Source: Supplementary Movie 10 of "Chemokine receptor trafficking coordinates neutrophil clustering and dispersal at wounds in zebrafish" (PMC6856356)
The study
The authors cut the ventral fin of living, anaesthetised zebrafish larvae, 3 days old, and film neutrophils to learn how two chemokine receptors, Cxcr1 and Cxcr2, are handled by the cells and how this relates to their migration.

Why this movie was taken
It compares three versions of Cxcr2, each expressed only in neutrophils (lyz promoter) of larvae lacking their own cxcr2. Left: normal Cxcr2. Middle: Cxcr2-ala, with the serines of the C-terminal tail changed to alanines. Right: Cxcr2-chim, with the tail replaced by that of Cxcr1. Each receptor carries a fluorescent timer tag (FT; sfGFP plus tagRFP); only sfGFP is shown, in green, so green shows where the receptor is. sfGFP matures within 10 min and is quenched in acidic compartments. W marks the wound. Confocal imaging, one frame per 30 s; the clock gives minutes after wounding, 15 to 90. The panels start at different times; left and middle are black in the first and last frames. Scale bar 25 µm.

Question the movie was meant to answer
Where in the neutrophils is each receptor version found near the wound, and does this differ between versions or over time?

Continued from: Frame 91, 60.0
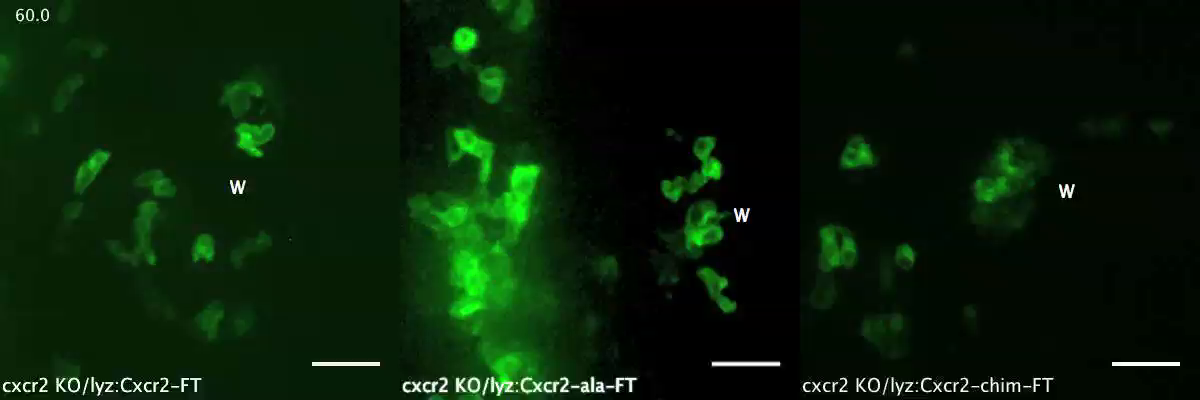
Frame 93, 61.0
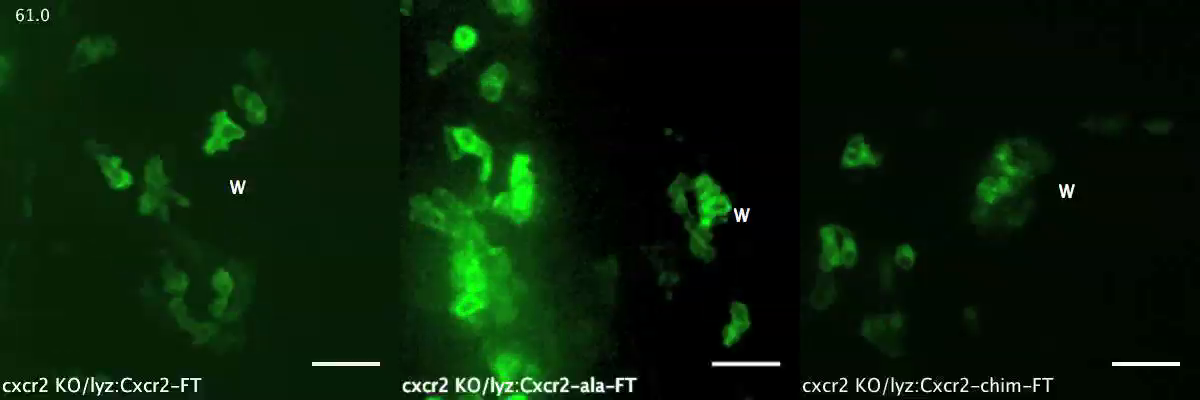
Neutrophils carrying Cxcr2-ala draw together again at the wound, this time into one clump. The upper cells move roughly 10 to 15 µm along the wound and meet the middle group by 60.5 min, then pack closer by 61 min, with a small gap left between cells. Signal is strongest where they touch or overlap, and outlines remain, consistent with surface receptor. The lowest cell goes the other way: it stretches to about 25 µm, then shortens about 14 µm farther from the clump, so the regrouping does not draw in every cell.

The brightest normal-Cxcr2 neutrophil turns back along the wound flank, moving about 10 µm in a minute. As it spreads, its bunched signal opens into a bright outline around a darker interior, and its neighbour shows a fainter one, so normal Cxcr2 persists at the surface of both. Other cells stay flat and dim, and partial internalisation there remains possible. Several of them regroup farther along the wound.

The Cxcr2-chim cluster is essentially unchanged.

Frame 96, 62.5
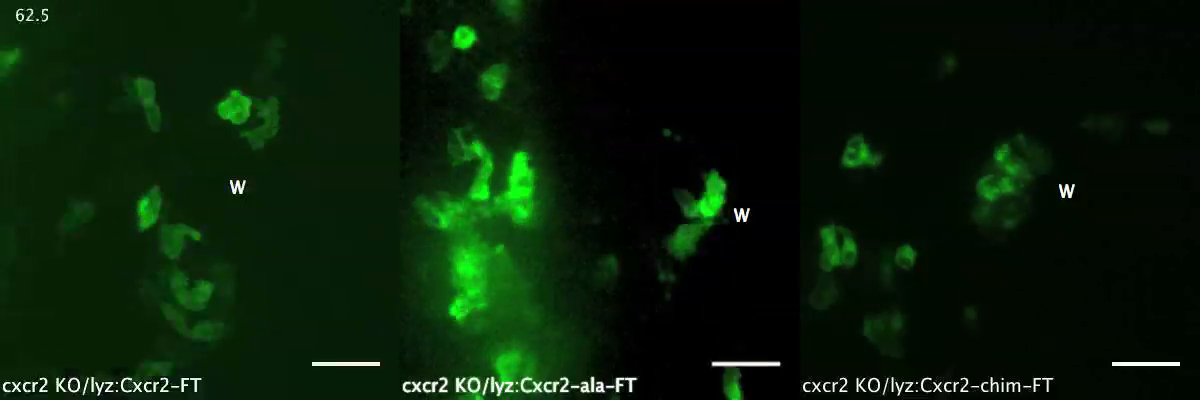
Normal-Cxcr2 neutrophils keep exchanging neighbours and spread into a row along the wound. What looked like one dim, branched cell resolves by 61.5 min into what are probably two overlapping cells. One crawls about 15 µm away over the next minute, while the other puts a protrusion toward the wound by 62.5 min. A brighter cell moves in between and keeps off-centre bright patches through compaction and lengthening, so internal receptor is possible there, though folded membrane still is too. The brightest cell stretches, then rounds up with a bright outline, again showing surface receptor, while its dim neighbour curls around it.

Cxcr2-ala neutrophils loosen their clump, one cell stretching away by 61.5 min, then draw together by 62.5 min into a bright elongated group and a dimmer one. The lowest cell travels at least 20 µm along the wound, away from the others, and is at the edge of view by 62.5 min. Overlap at 62.5 min obscures most outlines.

In the Cxcr2-chim larva, a dim cell crawls about 18 µm toward the wound side, but the cluster stays put with its bright spots.

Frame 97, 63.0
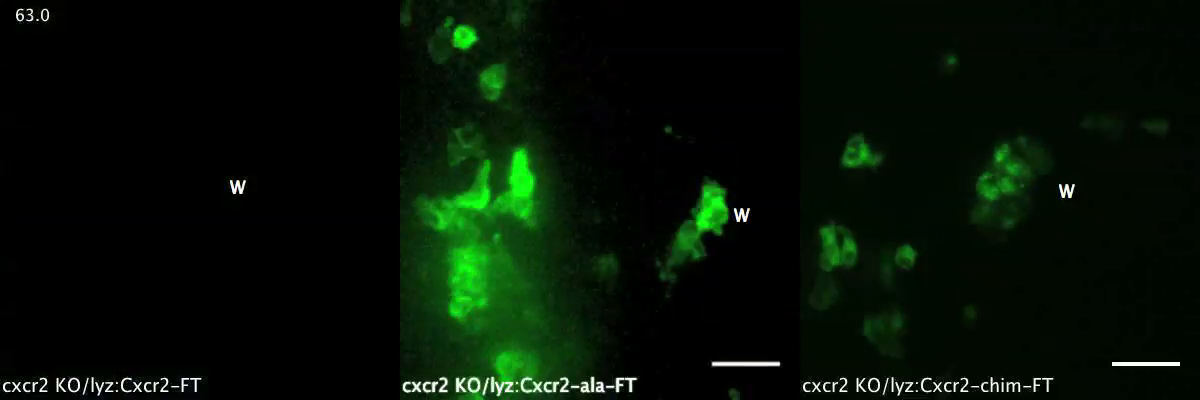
The normal-Cxcr2 recording has ended, so its darkness at 63 min is not receptor loss. Over its 40 to 62.5 min those neutrophils stayed motile. The brightest still had a clear surface rim at the end, while flatter, dimmer cells left partial internalisation possible but unproven.

Neutrophils carrying Cxcr2-ala close up further: the bright group shortens and thickens within 30 s, and the dim cell on its flank is no longer distinct, probably drawn in or overlapped. The dimmer neighbour lengthens with a thin end pointing away from the group but stays in contact. Bright borders reappear inside the bright group, consistent with surface receptor hidden by overlap at 62.5 min. The lowest cell has almost left the view.

The Cxcr2-chim cluster holds its place, with bright borders and spots around darker areas, so some surface receptor probably persists there too.

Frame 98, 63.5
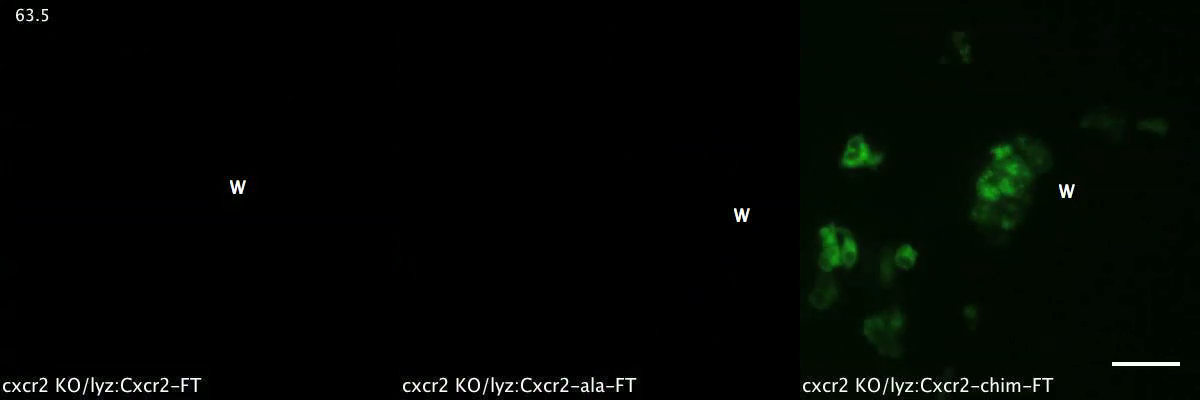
The Cxcr2-ala recording has now ended too, so those neutrophils going dark says nothing about their receptor. From 50 to 63 min they reached the wound, crawled back and forth along it, and clumped and separated repeatedly. Closed bright outlines kept returning after each flattening or overlap, which fits a receptor without tail serines staying at the surface. Normal-Cxcr2 cells more often looked dim and even, but the brightest kept a rim. The difference is therefore only suggestive, particularly as expression and display may differ.

Only Cxcr2-chim neutrophils remain in view. Their cluster holds its place, and its bright borders and dark centres look more closed up and speckled than 30 s ago. That is too quick to take as new endocytosis; slight packing or a small change in depth is likelier. One distant cell elongates and shifts about 5 µm, while the other resting cells barely move and keep bright rims.

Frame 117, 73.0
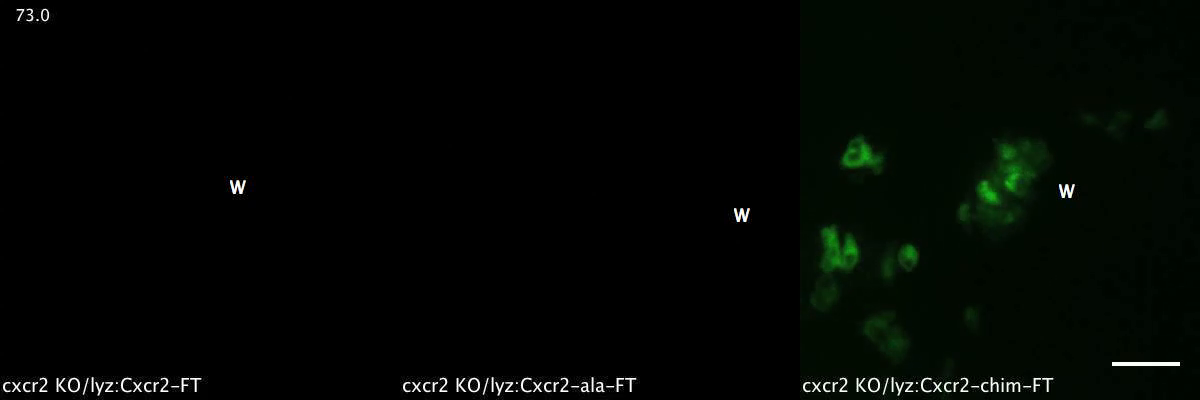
The Cxcr2-chim neutrophils still draw in newcomers, while receptor in the cluster gathers into compact spots. A dim cell arriving along the wound flank crawls about 45 to 50 µm from 63.5 to 68 min, stretched with a faint trailing part, or possibly two cells in file. It rounds up beside the cluster by 69.5 min, slides nearly 20 µm along the edge by 71.5 min and is turning back by 73 min. The cluster probably attracts it, perhaps through LTB4, which clustering neutrophils make in zebrafish wounds (PMC7372224), or through chemokine, but contact does not at once hold it.

Within the cluster, a gap opens beside a bright cell on the side away from the wound, although the cluster as a whole keeps its size. This cell is speckled until about 66.5 min, shows a bright, uneven outline around a darker interior at 70 to 71.5 min, and is compact and elongated by 73 min. The outline supports some Cxcr2-chim still being at its surface, while the earlier small spots could be endosomes.

The cluster's signal is spottier over these ten minutes than it was around 60 min, whereas distant resting cells keep their rims and places. A general loss of focus or bleaching would affect both, so receptor moving into internal vesicles near the wound is a fair explanation; cells rounding up against each other could contribute.

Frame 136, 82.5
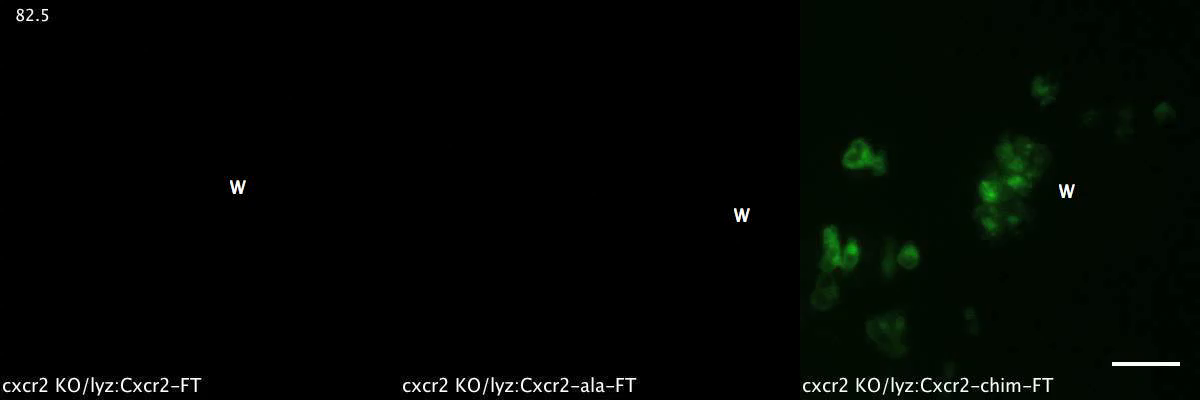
Neutrophils carrying Cxcr2-chim keep probing the cluster before joining it, while receptor inside the cluster becomes still more concentrated in spots. The cell turning back at 73 min is probably the one seen about 25 µm away beside the upper part at 74.5 min. It stretches out a thin process by 76 min, rounds up by 78 min, then elongates back along the edge by 79.5 min and appears to merge with the lower part by 81 min. Such reversals suggest competing local cues rather than a simple gradient.

A second dim neutrophil enters along the wound side by 79 min, crawls more than 20 µm toward the cluster and bunches up by 82.5 min without reaching it.

The cluster stays in place. Its members now resolve as rounded cells, a few with outlines around darker interiors, so some receptor probably remains at the surface. Several others, including the brightest, carry compact patches of roughly 3 to 5 µm, smaller than a whole cell. Partial internalisation into a pool that is not strongly acidic fits this, though membrane overlap in a packed cluster could still mimic some spots. Distant resting cells barely change and do not become spottier.

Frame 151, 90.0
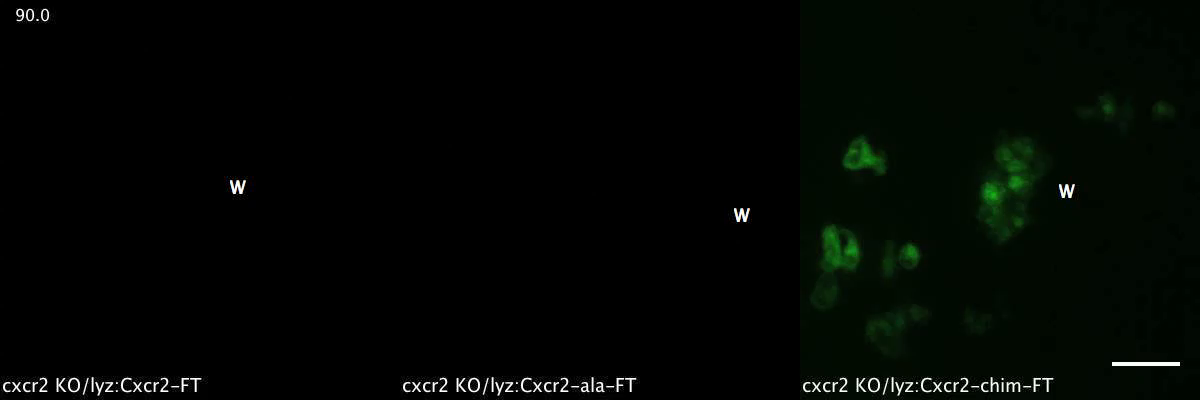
A Cxcr2-chim neutrophil near the cluster turns away from it, so the cluster's pull does not override other cues. The dim cell that bunched up at 82.5 min stretches by 84 min, crawls about 25 µm along the wound side by 86 min, then slows beside other dim cells and stays there. Its signal weakens on stretching and partly concentrates on stopping, so shape probably explains this better than receptor loss.

The cluster holds its place while its lower part narrows, probably by repacking. One bright patch there fades by 90 min, through internalisation, unfolding, altered depth or bleaching, since even the brightest resting cells have dimmed by about a third since 15 min. The brightest clustered cell remains concentrated and speckled, and the cluster as a whole is as spotted as it has been since 50 min.

Among the distant cells, two neighbours close up again around a dark gap from about 86.5 min, as they had before 73 min, and their bright borders are consistent with surface receptor. Across 75 min, Cxcr2-chim therefore persists at the surface of cells away from the wound, while cells held in the cluster shift toward a spotted pattern. Partial internalisation near the wound is the likeliest reading, though packing may add to it.

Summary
Neutrophils sense wound chemokines through Cxcr1 and Cxcr2. The receptor tail generally influences whether activated receptor stays at the surface or is internalised. All three Cxcr2 versions were present in neutrophils at the wound.

In the Cxcr2-chim larva (15 to 90 min), an arc of dim neutrophils had regrouped into a cluster by 24.5 min. It gained bright cells until about 39.5 min, tightened by 49.5 min and then held its place, while several bright cells farther away stayed put. From about 62 min its receptor signal became increasingly spotted. Later arrivals probed it, and one turned away after 82.5 min.

Normal-Cxcr2 neutrophils (40 to 62.5 min) formed only loose, changing groups. The brightest arrived between 43 and 46.5 min, then crawled back and forth along the wound. Cxcr2-ala neutrophils (50 to 63 min) also patrolled it, forming a chain at 58 min that broke within 30 s and bunching again from 61 min. Receptor signal often concentrated when cells shortened and evened out when they spread, so brightness alone is a poor measure of receptor loss.

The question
The movie answers this mostly. Normal Cxcr2 and Cxcr2-ala outline neutrophils at the wound, so both remain at least partly at the surface (40.5, 54.5, 56.5 and 62.5 min). Outlines recur across several Cxcr2-ala cells and are clearest in fewer normal-Cxcr2 cells, but neither becomes more spotted with time, so these two do not differ convincingly. Cxcr2-chim outlines resting cells away from the wound throughout, whereas clustered cells are speckled by 49.5 min and their signal becomes more spotted between about 62 and 90 min while the resting cells do not change. This favours partial internalisation near the wound driven by the Cxcr1 tail. It resembles Cxcr1 in another recording from this study (Supplementary Movie 4), where Cxcr1 becomes spotted at the wound and Cxcr2 keeps outlines. A review of the zebrafish work likewise describes Cxcr1 as internalised and Cxcr2 as stable at the plasma membrane (PMC7053378). Some chim borders remain, packing could mimic some spots, and cells nearest the wound were already dim at 15 min, so the earliest step was missed. Bleaching dims the resting cells too, so fading alone is not receptor loss.

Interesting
Cxcr2-chim neutrophils stay clustered while the others keep roaming. The Cxcr1 tail may weaken a Cxcr2 signal that lets cells disperse, a role reported for Cxcr2 (PMC7053378). The contrast is strong here, but in other larvae (Supplementary Movie 12) dense groups form with all three versions and the chim groups are only slightly more persistent, so I am unsure how general it is. Tracking many larvae at matched times and expression, with LTB4 signalling blocked in some, would test this.

Bright Cxcr2-chim cells away from the wound mostly rest, yet one polarised and joined the cluster between 27.5 and 34 min, after two earlier short protrusions that it withdrew. Surface receptor may not suffice for migration without enough ligand or a relay signal. I am moderately sure of the behaviour, less so of the reason. Imaging calcium or PI3K activity alongside receptor, or supplying Cxcl8 locally, could separate these.

Cxcr2-ala neutrophils repeatedly reverse along the wound, often after contacts. Contact repulsion or a flat chemokine field could explain this; I am unsure which. Comparing turning after contacts with turning of isolated cells, across all three receptors, would help.

